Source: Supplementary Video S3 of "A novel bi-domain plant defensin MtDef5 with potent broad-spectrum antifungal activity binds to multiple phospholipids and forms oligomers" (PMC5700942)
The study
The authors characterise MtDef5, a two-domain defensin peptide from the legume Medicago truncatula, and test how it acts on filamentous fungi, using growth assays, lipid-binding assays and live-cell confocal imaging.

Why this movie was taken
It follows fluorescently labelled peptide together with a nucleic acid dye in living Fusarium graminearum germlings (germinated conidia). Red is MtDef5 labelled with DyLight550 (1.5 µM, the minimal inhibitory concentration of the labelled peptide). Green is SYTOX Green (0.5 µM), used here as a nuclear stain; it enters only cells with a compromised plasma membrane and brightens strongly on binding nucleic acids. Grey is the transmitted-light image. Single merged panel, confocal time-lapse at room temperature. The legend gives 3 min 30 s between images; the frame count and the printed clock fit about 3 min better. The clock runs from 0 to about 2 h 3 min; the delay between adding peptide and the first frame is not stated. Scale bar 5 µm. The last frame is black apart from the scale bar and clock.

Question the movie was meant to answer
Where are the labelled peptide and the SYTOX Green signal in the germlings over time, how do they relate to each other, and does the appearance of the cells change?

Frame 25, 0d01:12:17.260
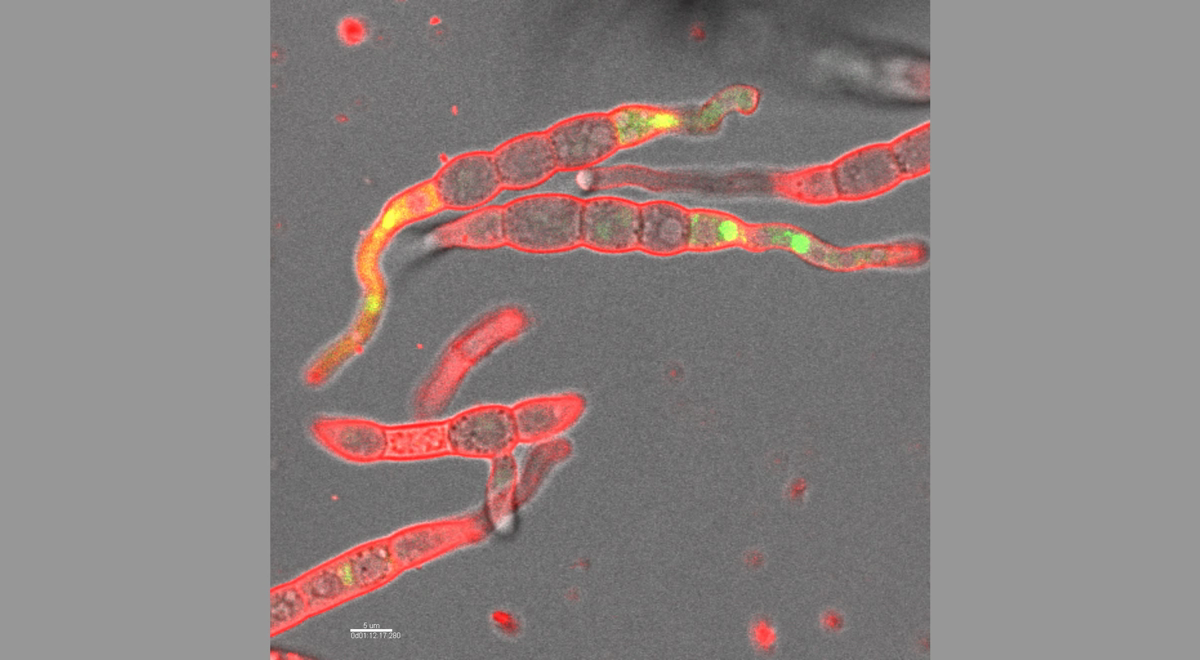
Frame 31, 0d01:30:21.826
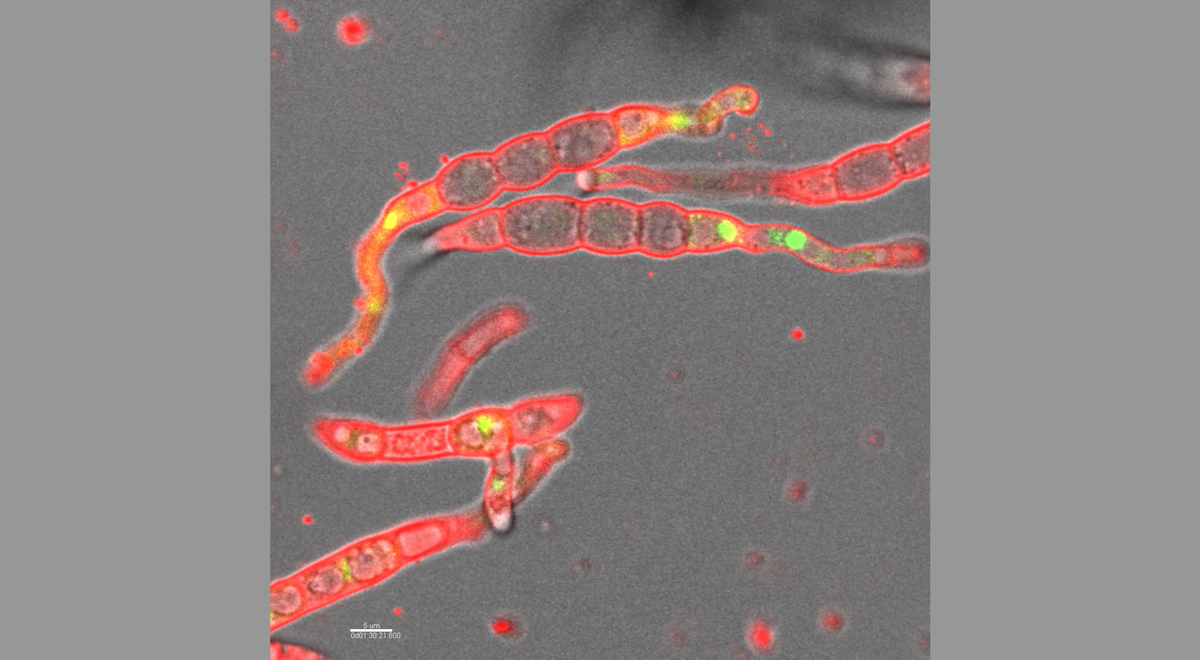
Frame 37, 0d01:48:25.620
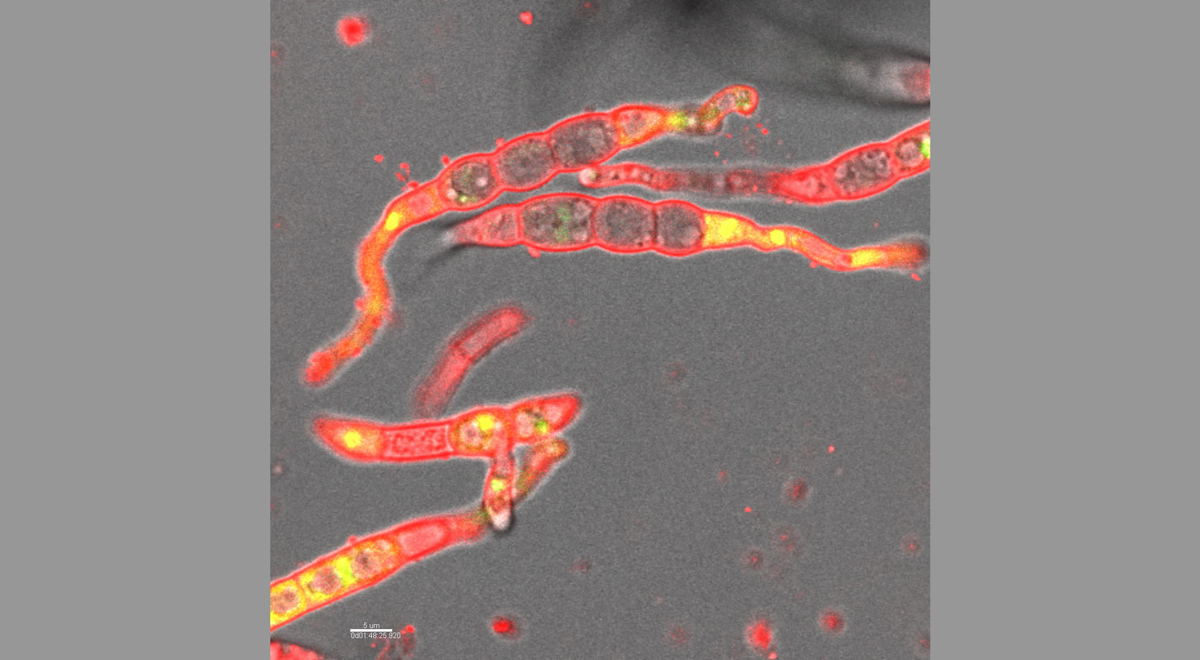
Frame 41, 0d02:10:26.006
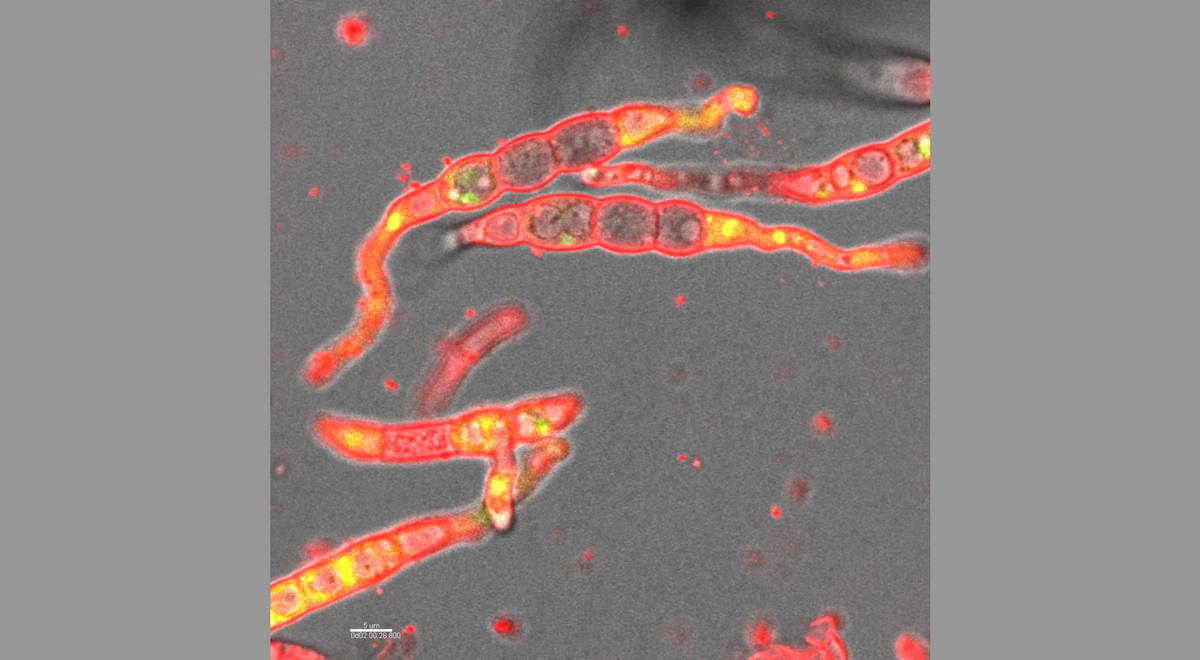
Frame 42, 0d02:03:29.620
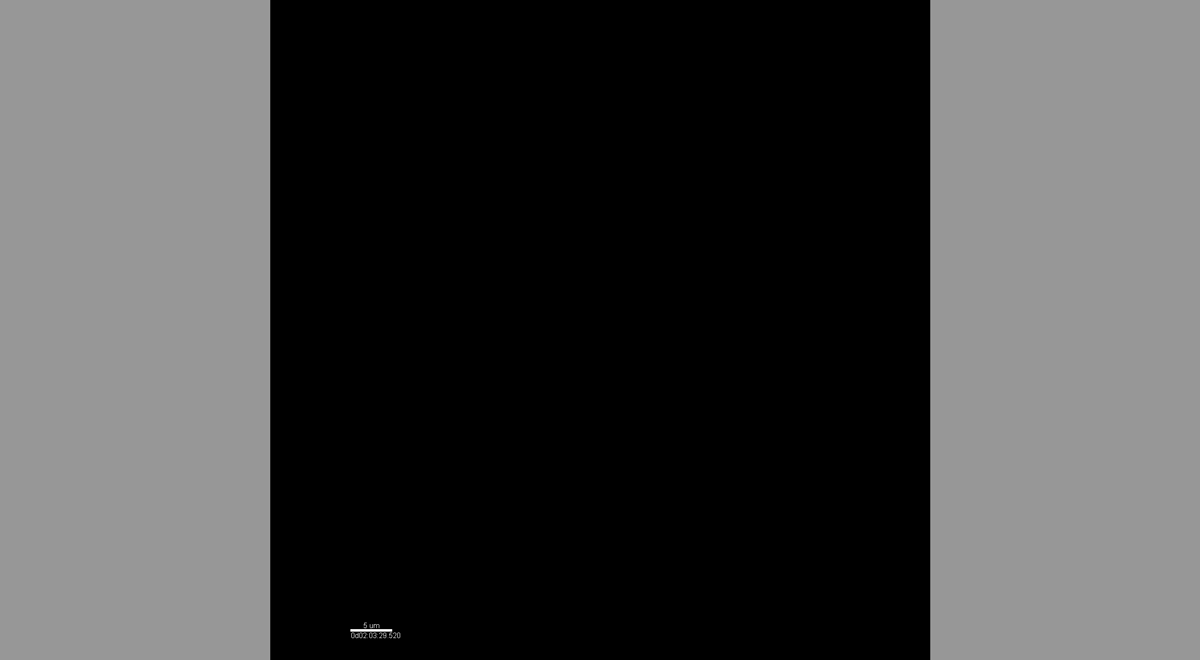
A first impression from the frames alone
Several cells fill with peptide while showing almost no SYTOX. Seen: the lower-left end cell fills with MtDef5 around a pale body from about frame 26 with little dye. The middle conidium's tapered end cell, not singled out in the notes, shows faint dye in frames 3 to 11, loses it, then gains peptide around a round pale body by frames 36 to 41 with little dye. Established: the dye should be able to pass wherever the peptide passes through an open lesion. Inference: uptake by translocation or endocytosis, prior nucleic acid loss, or dye blocked by peptide. Out-of-focus surface coat could mimic filling in narrow cells.

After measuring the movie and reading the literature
A few cells fill with peptide before dye
In one movie of a fungus treated with a red defensin, three narrow end cells took up peptide while a green dye for leaky cells stayed faint, although two of the three began to show the dye by the end and most other cells showed dye first or at the same time.

Limits first. The test that would settle this, a z-stack or nuclear marker, does not exist for this movie, and three counts went against a broad claim. Of 10 cells that filled with MtDef5, dye came first or within a frame in 7. Of 6 cells with an abrupt peptide jump, dye rose in 5. In the N. crassa movie with the same dyes, peptide led in 0 of 8 cells or groups. The order count also shifts with threshold: at a lower red level, 5 of 12 cells look peptide-first.

What survives is narrow. Peptide clearly led in 2 of 10 filled cells, and a third was filled without dye as the movie ended. The best case is the lower-left germling's end cell. Its red jumps from 115 to 146 at frames 25-27 while green falls slightly, and a sharp pale body, probably a vacuole, appears outlined in red. Green stays at 6 or below for about 30 minutes by the printed clock, then rises to 20, and 37 in the neck. Its neighbour in the same germling gained dye at its own jump, so the measurement detects dye when present. The right-hand end cell shows peptide for some 15-35 minutes before a green spot at frame 39. The middle conidium's tapered end shows faint early dye, loses it, and ends red-ringed with green near 5. All three had some faint early dye, so none was sealed to it throughout.

The cause is untested. Peptide getting in ahead of detectable dye is the best single reading, but only about 40%. All three cells are narrow conidium ends, so a nucleus outside the one optical plane is a serious rival. Peptide displacing or quenching the dye is another: a rectangular cell fell from green 74 to 3 as red rose, though bleaching could do the same. Surface coat may feed the slow early rise, but cannot draw a vacuole outline; a wide sealed cell with bright rims reads only 20-36 inside. Bleed and saturation do not explain low green, since equally red cells are yellow. Endocytosis or translocation is not tested.

The paper shows this field in split channels (Supplementary Fig. S3) and bulk dye uptake within tens of minutes (Fig. 8C), but does not discuss peptide-positive, dye-poor cells. Defensin entry before permeabilisation is in print for NaD1, and stated there for MtDef4 in this fungus. What is left is a longer delay in two cells for a sister defensin: minor, and open to a focus explanation.

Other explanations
(a) Nucleus and RNA-rich cytoplasm out of the single optical section, about 28%. For: all three are narrow, tapered conidium ends, where little cytoplasm lies in plane; the lower-left nuclear signal flickered 28, 15, 5, 16 over frames 5-11; late green enters from the neck. Against: other end cells turn bright green. No z-stack exists, so it cannot be run.

(b) Dye excluded, displaced or quenched by peptide (including energy transfer to DyLight550), about 18%. For: the lower conidium's rectangular cell fell from green 74 to 3 as red rose to 158. Against: many cells hold strong green with saturated red; bleaching or nucleic acid loss could explain that fall.

(c) Surface coat or out-of-focus glow, about 9% as a full account. For: slow early red rise in narrow ends, and clipping flattens the late profiles. Against: the lower-left two-frame step and the outlined vacuole; a wide sealed cell with bright rims shows only 20-36 inside. Weakest exclusion is in the middle cell before frame 39.

(d) Earlier nucleic acid loss, about 5%. Against: lower-left interior red was 39 at frame 1 and late dye still finds targets in two cells.

(e) Channel bleed or masking of green by clipped red: excluded by yellow sister cells and dye-free red rims.

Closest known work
Nearest: PMC5872323 (opened), NaD1 in Candida. It states that NaD1 enters the cytoplasm before permeabilisation, and that MtDef4 enters F. graminearum cytoplasm before permeabilisation. Same: single-cell timing with peptide filling ahead of full death-dye signal. Differs: yeast, propidium iodide, delays of minutes, some dye at first entry. Left as new: only a longer delay in 2 cells (and one unfinished case) for MtDef5.
PMC3853197 (opened), MtDef4: uneven internalisation among F. graminearum cells with the same label; states that in N. crassa it enters without SYTOX uptake.
PMC2568956 (opened), histatin-5: peptide and propidium iodide enter together with vacuole expansion, like the 5 of 6 coupled jumps here.
PMC3549957 (abstract only), PAF26 endocytosis. The MtDef4 cross-species comparison paper was not found in the open set.

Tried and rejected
Needed tests that cannot be run: z-stack or nuclear marker (is the nucleus in plane?), uptake inhibitors, unlabelled-peptide or dye-only control movie.
Run and came out against the claim or my reading: all-cell order count (7 of 10 green first or tied); step coupling (5 of 6 with dye); S4 whole-cell order (0 of 8 red first); endpoint test (2 of 3 named cells gain green); threshold dependence of the count.
Dropped: 'slow tail of a common peptide-first order', and 'S4 repeats it'.
Rejected artefacts: red clipping hiding green; bleed-through; coat as a full account for the lower-left cell. S2 opened but not analysed, having no SYTOX.
ROIs are hand-drawn; S4 used fixed boxes, one possibly holding more than one cell.

